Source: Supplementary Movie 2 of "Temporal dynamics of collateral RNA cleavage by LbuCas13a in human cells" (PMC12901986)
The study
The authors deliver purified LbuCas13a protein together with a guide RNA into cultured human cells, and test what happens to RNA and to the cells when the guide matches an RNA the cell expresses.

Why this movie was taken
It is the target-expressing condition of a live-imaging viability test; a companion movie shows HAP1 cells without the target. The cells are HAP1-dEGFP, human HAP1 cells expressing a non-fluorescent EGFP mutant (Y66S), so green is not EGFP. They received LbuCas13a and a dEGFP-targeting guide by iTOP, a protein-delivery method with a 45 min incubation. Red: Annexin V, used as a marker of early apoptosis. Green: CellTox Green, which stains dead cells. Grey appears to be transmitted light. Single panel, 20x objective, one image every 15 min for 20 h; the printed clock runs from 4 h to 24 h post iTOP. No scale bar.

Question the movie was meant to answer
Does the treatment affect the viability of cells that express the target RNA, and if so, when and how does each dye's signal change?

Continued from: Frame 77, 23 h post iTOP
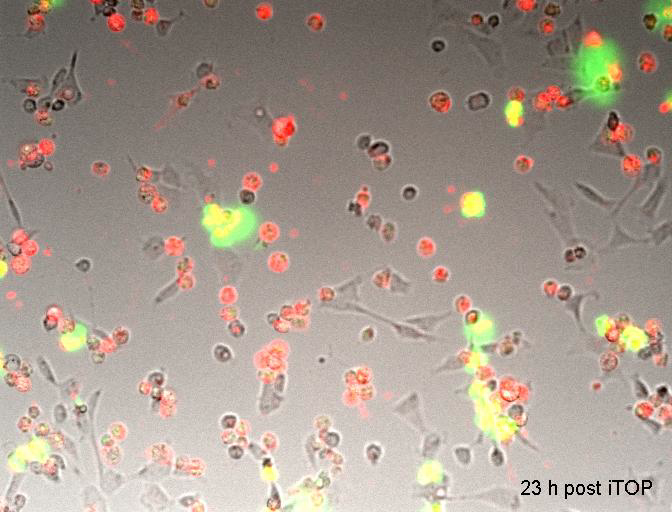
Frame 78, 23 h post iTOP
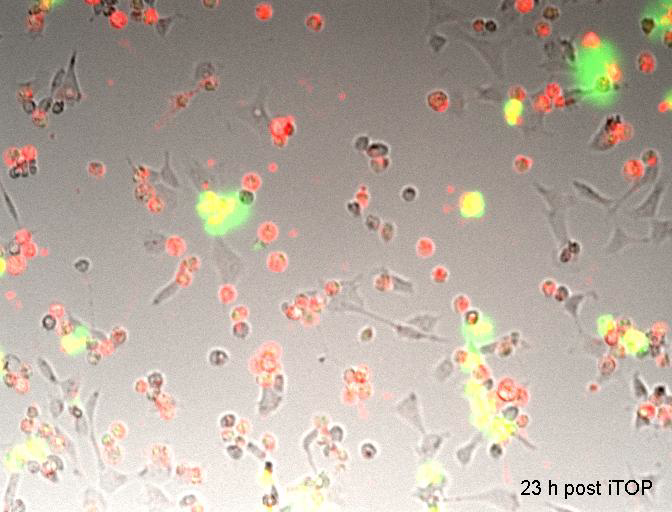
At least one more HAP1 cell probably completes division here, nearly a day after delivery. The smooth oblong cell in the upper right-centre disappears, and two flat, unlabelled cells lie on either side of its place. Its rounding, elongation and replacement by a spread pair, all within about an hour, fit mitosis at an ordinary pace followed by daughter reattachment, so early retraction now looks unlikely, although neighbours moving in could mimic this. With the division near 14.5 h, it implies that a few cells kept enough RNA and protein synthesis to cycle, perhaps because they received little active Cas13a.

Nearby, a round unlabelled cell flattens and tapers, and the flat cell below the left-centre CellTox clump spreads more clearly. At the right, by contrast, a triangular spread cell shrinks against Annexin V-positive neighbours into a dark, compact body, suggesting execution without clear phosphatidylserine exposure of its own. An Annexin V-positive cluster near the centre is drawn to adjacent spindles, probably through surviving adhesions.

The newly CellTox-positive lower-edge cell keeps its dye, supporting rupture; no further uptake is secure.

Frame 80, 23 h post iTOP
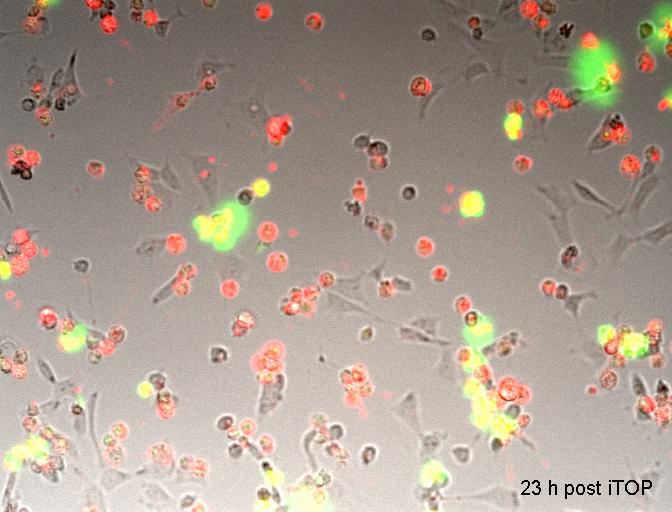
Membrane rupture again catches up with phosphatidylserine exposure. Two round HAP1 cells, one beside the left-centre CellTox clump and the other in a small lower-left cluster, still carry only Annexin V midway through the interval, then take up CellTox within about 15 minutes. Both stay next to the same unlabelled neighbours, so secondary necrosis fits much better than arriving debris. Those neighbours exclude the dye, so rupture is decided cell by cell, probably as each runs out of energy to maintain its membrane. Most Annexin V-positive cells remain sealed.

Earlier steps of death also continue. Near the top right, a dark cell beside the large CellTox clump collapses into compact lobes, and a tapered cell at upper right-centre rounds up smoothly; neither carries clear Annexin V. In the central chain, a round cell becomes irregular, probably starting to bleb.

Adhesion persists elsewhere: near the division candidate, a flat cell curves out beside an Annexin V-positive cell that has shifted upward, perhaps pulled by it.

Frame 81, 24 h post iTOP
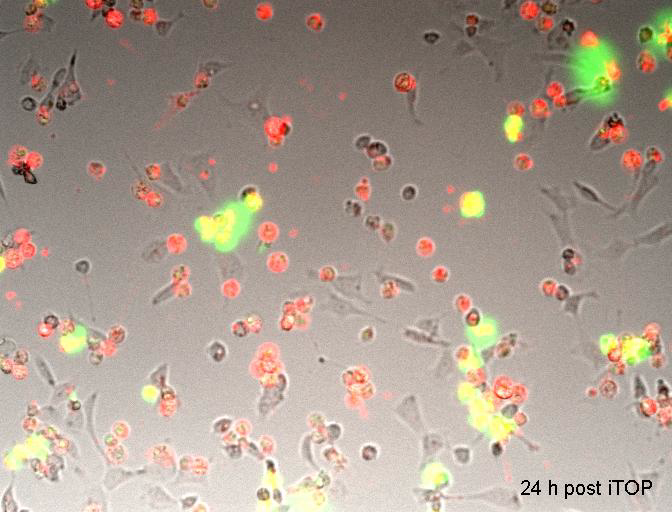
At 24 h, the end of the movie, HAP1 cells still have opposite fates side by side. In the small lower-left cluster, the round, unlabelled neighbour of the recently ruptured cell tapers and seems to respread, so its adhesion still works despite the contact. The other newly ruptured cell keeps CellTox and is now pressed against its unlabelled partner, supporting lasting permeability; no further uptake is secure.

Execution continues unevenly. In the central chain, two cells stay lobed without clear Annexin V, again showing prolonged blebbing before exposure, while the collapsed cell beside the large upper-right clump becomes a compact, unlabelled body. A smooth round cell near the top turns oval, which fits either mitosis or retraction. An Annexin V-positive cell and its attached flat neighbour shift together, so living and dying cells remain mechanically linked.

Over 20 h, many target-expressing cells died asynchronously, with Annexin V usually preceding CellTox by hours, yet a minority stayed adherent. In the target-free companion, after the same iTOP, enzyme and guide, the sheet stays attached and fills its gaps, and Annexin V-positive bodies only double, against a more than fourfold rise here. Most of this death therefore depends on the target-expressing cells, as expected if target-activated Cas13a causes it; iTOP stress accounts for little.

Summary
Guide-loaded LbuCas13a should pair with dEGFP mRNA inside these HAP1 cells and may then cut bystander RNAs, as other Cas13 enzymes do in human cells (PMC10049998, PMC6794629). The movie does not show RNA; it shows how cells fail. At 4 h the cells form a largely attached, intact sheet with scattered earlier deaths. From about 6 h, individual cells retract, often bleb, become compact and expose phosphatidylserine to Annexin V, which fits apoptosis. Onset is asynchronous: most new Annexin V appears by about 14.5 h, when the sheet is already chains, clusters and bare substrate, and a few cells still enter execution near 24 h. Membrane rupture lags. Many Annexin V-positive cells exclude CellTox for hours; those that rupture often do so within one 15 min interval, fitting secondary necrosis. Survivors are narrower and mechanically linked to dying cells. A minority still spreads, and at least two probably divide (near 14.5 h and 23 h), but they do not refill the gaps.

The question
Yes: viability falls, and the fall depends on the target-expressing cells. Annexin V-positive bodies rise from about 28 at 4 h to 61 at 9 h, 117 at 14.5 h and 130 at 24 h. In the target-free companion, with the same iTOP, enzyme and guide, they go from 29 to 31, 43 and 61, while its sheet stays attached and fills its gaps. CellTox comes later and separates the two less: about 13 positive bodies until 13 h, then 40 at 24 h here, against 13 rising to 29 in the companion. The isolated round cell right of centre shows the order: Annexin V from about 6 h, CellTox at about 15 h. CellTox area is a poor death count because clumps drift and glow, and it is nearly equal in the two movies at 24 h. These are single fields with overlapping cells, so the counts are approximate. iTOP stress alone is an unlikely cause; RNA cleavage itself, and any clonal difference between the two cell lines, are not tested here.

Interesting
1. Apoptotic cells stay sealed for hours, about 9 h in the isolated cell, then rupture within 15 min beside intact neighbours. Rupture may be an active step, perhaps NINJ1-dependent, as in other secondary necrosis (PMC10657445), or a threshold of energy loss. I am confident of the delay, not the cause. Test: NINJ1 knockout or glycine, which blocks NINJ1 clustering (PMC9754625), with ATP imaging.

2. Retraction often precedes Annexin V, and some rounded cells respread or stay unlabelled; the tethered cell on the left is still unlabelled at 24 h. Loss of short-lived adhesion proteins or stalled mitosis could explain this: one round cell pinched into two bodies near 17 h, then became one again. I am fairly confident of the order and less so of reversal, because cells overlap. Test: adhesion and chromatin reporters with a caspase sensor, with and without caspase inhibition.

3. Adjacent cells have opposite fates, and the few divisions run at an ordinary pace, from rounding to spread daughters within about an hour. That suggests an all-or-none split, with some cells scarcely hit, more than a uniform slowdown. Uneven Cas13a dose, target level or stress tolerance could explain it. The heterogeneity is clear; the causes are guesses. Test: labelled Cas13a, single-cell dEGFP RNA and nascent-protein measurements, and division tracking in both movies.

